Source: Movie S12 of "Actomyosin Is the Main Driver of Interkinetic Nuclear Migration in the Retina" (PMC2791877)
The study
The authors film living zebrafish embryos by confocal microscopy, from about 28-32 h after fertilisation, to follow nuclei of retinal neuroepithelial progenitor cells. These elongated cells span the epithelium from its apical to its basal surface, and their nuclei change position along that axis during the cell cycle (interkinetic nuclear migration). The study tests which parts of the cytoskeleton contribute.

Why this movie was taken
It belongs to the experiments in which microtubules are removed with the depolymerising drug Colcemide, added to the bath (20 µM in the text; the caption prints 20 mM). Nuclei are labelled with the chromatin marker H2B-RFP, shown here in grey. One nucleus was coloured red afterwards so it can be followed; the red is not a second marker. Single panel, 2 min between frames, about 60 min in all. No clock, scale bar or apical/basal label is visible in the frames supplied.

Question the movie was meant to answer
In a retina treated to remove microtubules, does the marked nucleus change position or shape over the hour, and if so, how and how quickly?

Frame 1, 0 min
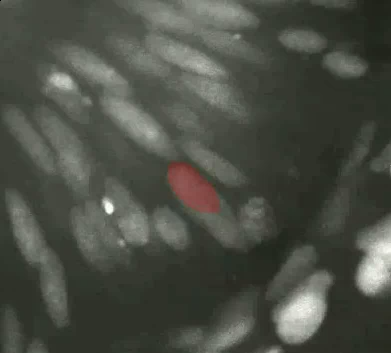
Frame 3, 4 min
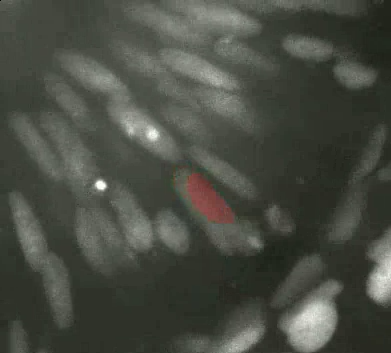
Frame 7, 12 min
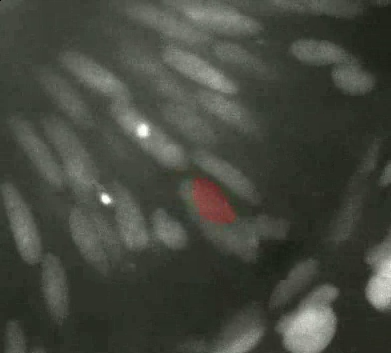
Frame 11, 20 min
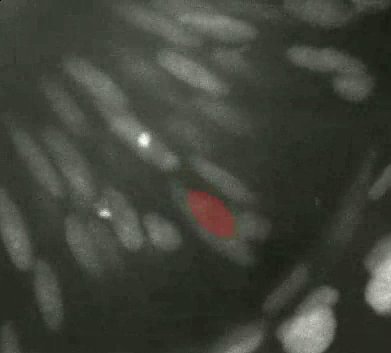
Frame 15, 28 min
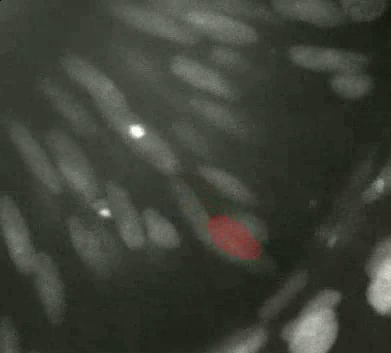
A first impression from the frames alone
The hand-drawn mark may pass from one nucleus to the one ahead, so part of the run may be an identity switch. At 0-22 min a pale elongated nucleus lies partly under and ahead of the mark, its tip near the gap-facing edge. At 24-30 min pale chromatin is visible both behind and ahead of the mark, and at 28-30 min the pale front extends beyond it. From 36 min, after allowing by eye for neighbour drift, the nucleus left behind occupies roughly the place where the mark began, and the mark occupies roughly the place of the nucleus ahead. Inference: either the runner overtook a nucleus that then appeared behind it, or the first nucleus stayed put and the mark moved to the leading one. In the second case the true displacement could be only about a third of a nuclear length, and the 22-32 min bursts would be partly drawing steps. Rounding at the edge would remain, but belong to the leading nucleus. This sharpens the brief tracking-error caveat in the summary.

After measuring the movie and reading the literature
Marked nucleus probably slid past its neighbours
In this one movie the red hand-drawn mark often ignores visible outlines, but chromatin really leaves the place where the mark began, so the nucleus more likely slid past its neighbours than was swapped for one of them, although a swap near 30 minutes cannot be ruled out.

Does the red mark follow one nucleus to the apical surface, or pass to another already near it? The decisive test, the original z-stacks, could not be run; what follows is 1 nucleus in 1 flattened movie.

The reader's description is largely right. Pale chromatin lies ahead of the mark, a pale nucleus is uncovered behind it after about 22 min, and a dim front extends beyond it at 28-30 min. The mark is loose: its lower-left edge crosses continuous chromatin at 4-26 min, and 6 of 8 edge sectors are indistinct at 10-16 min, against none at 54-58 min. Marks in S8, S1 and S11 are mostly clearer.

If the first nucleus had simply stayed, its chromatin would remain. Instead its width at the start falls from 35 px to 8-14 px by 20-36 min, and a trailing edge moves from -12 to 50 px between 10 and 30 min (-5 to 44 without drift correction), while a neighbour stays flat. The edge does not depend on the tint model or on thresholds of 64-72, though a threshold of 75 misses it early. Signal leaves the rear, peaks in the middle at 28 min, then appears ahead; the total is roughly conserved from 20 to 38 min. The simplest reading is a nucleus passing alongside others, at about 0.4-0.5 um/min on an approximate scale.

Several measurements limit this. The trailing edge stops near 50 px at an upper-right nucleus while the mark continues, and the leading body is dim. The visible front barely moves before 24 min, and front-rear distance is not constant, so its 65-67 px match to the initial 66 px at 28-30 min is weak. Two of the three mark bursts exceed the chromatin steps, supporting the reader's suspicion of drawing steps. The signal budget also fits a relay in which the first nucleus stops and the one ahead goes on. I give true passing about 68%, relay 18%, a rear nucleus that stayed but reshaped 9%, and focus 5%.

The paper shows these frames in Fig. 5D as rapid apical migration and plots Colcemide data in Figs 3 and 4, without discussing the overlap. Passing by G2 nuclei is known in mouse, and tracking difficulty is documented in this retina. So the apical run is already reported; what remains is a caution about one illustrative track. Identity, force and mechanism are untested.

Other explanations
1. Relay or late hand-over, about 18%: the first nucleus moves roughly 50-60 px and stops in the cluster, while a nucleus already ahead moves to the edge and inherits the mark near 28-34 min. For: trailing edge stops at about 50 px; leader is dimmer; signal budget allows it. Against: an upper-right body is already present at 0-4 and from 12 min (readings at 6-10 min failed), so the stop need not be the runner. The leader's own visible front would have moved 22-36 px, 0.3-0.55 nuclear length.
2. The first nucleus remained the rear one and the mark hopped, about 9%. The strict version, staying put unchanged, contradicts the emptied start position. A version in which it narrowed and shifted toward the lower-left is not excluded: a rear nucleus does end near the start, and mark edges are poor.
3. Emptying by focus or z shift, about 5%: total signal is conserved from 20 to 38 min and a neighbour is flat, but signal fell from 1684 to 1093 between 0 and 20 min (bleaching, focus or moving background).
4. Tint-removal artefact: negligible.

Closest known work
PMC2791877 (opened), nearest: same movie and the same apical run; does not discuss overlap or the mark. 
PMC7538155 (opened): zebrafish retina light-sheet; automatic linkage about 65% accurate, extensive manual correction needed; untreated. 
PMC11659106 (opened): mouse telencephalon; G2 nuclei pass other nuclei, which can shift sideways; other species, no microtubule drug. 
PMC5931692 (opened): elastic recoil near mitotic cells; only of side interest here. 
What is left as new: only a caution that this one illustrative track cannot be verified from the published view.

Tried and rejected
Whole-field phase correlation: regions disagreed on drift. Upper-neighbour template slid onto the moving cluster. First stationary control started off the nucleus; redone in a check. Second landmark failed. Trailing edge before 10 min runs into a touching nucleus and is unused. Rear-tip tracking unstable. Brightness could not separate identities: the mitotic body (38-46k) is of nuclear size but overlap and fading prevent matching. My earlier claim that all mark bursts matched chromatin steps is withdrawn: 1 of 3 does. The claim that front and rear advance together is narrowed to 24-30 min.

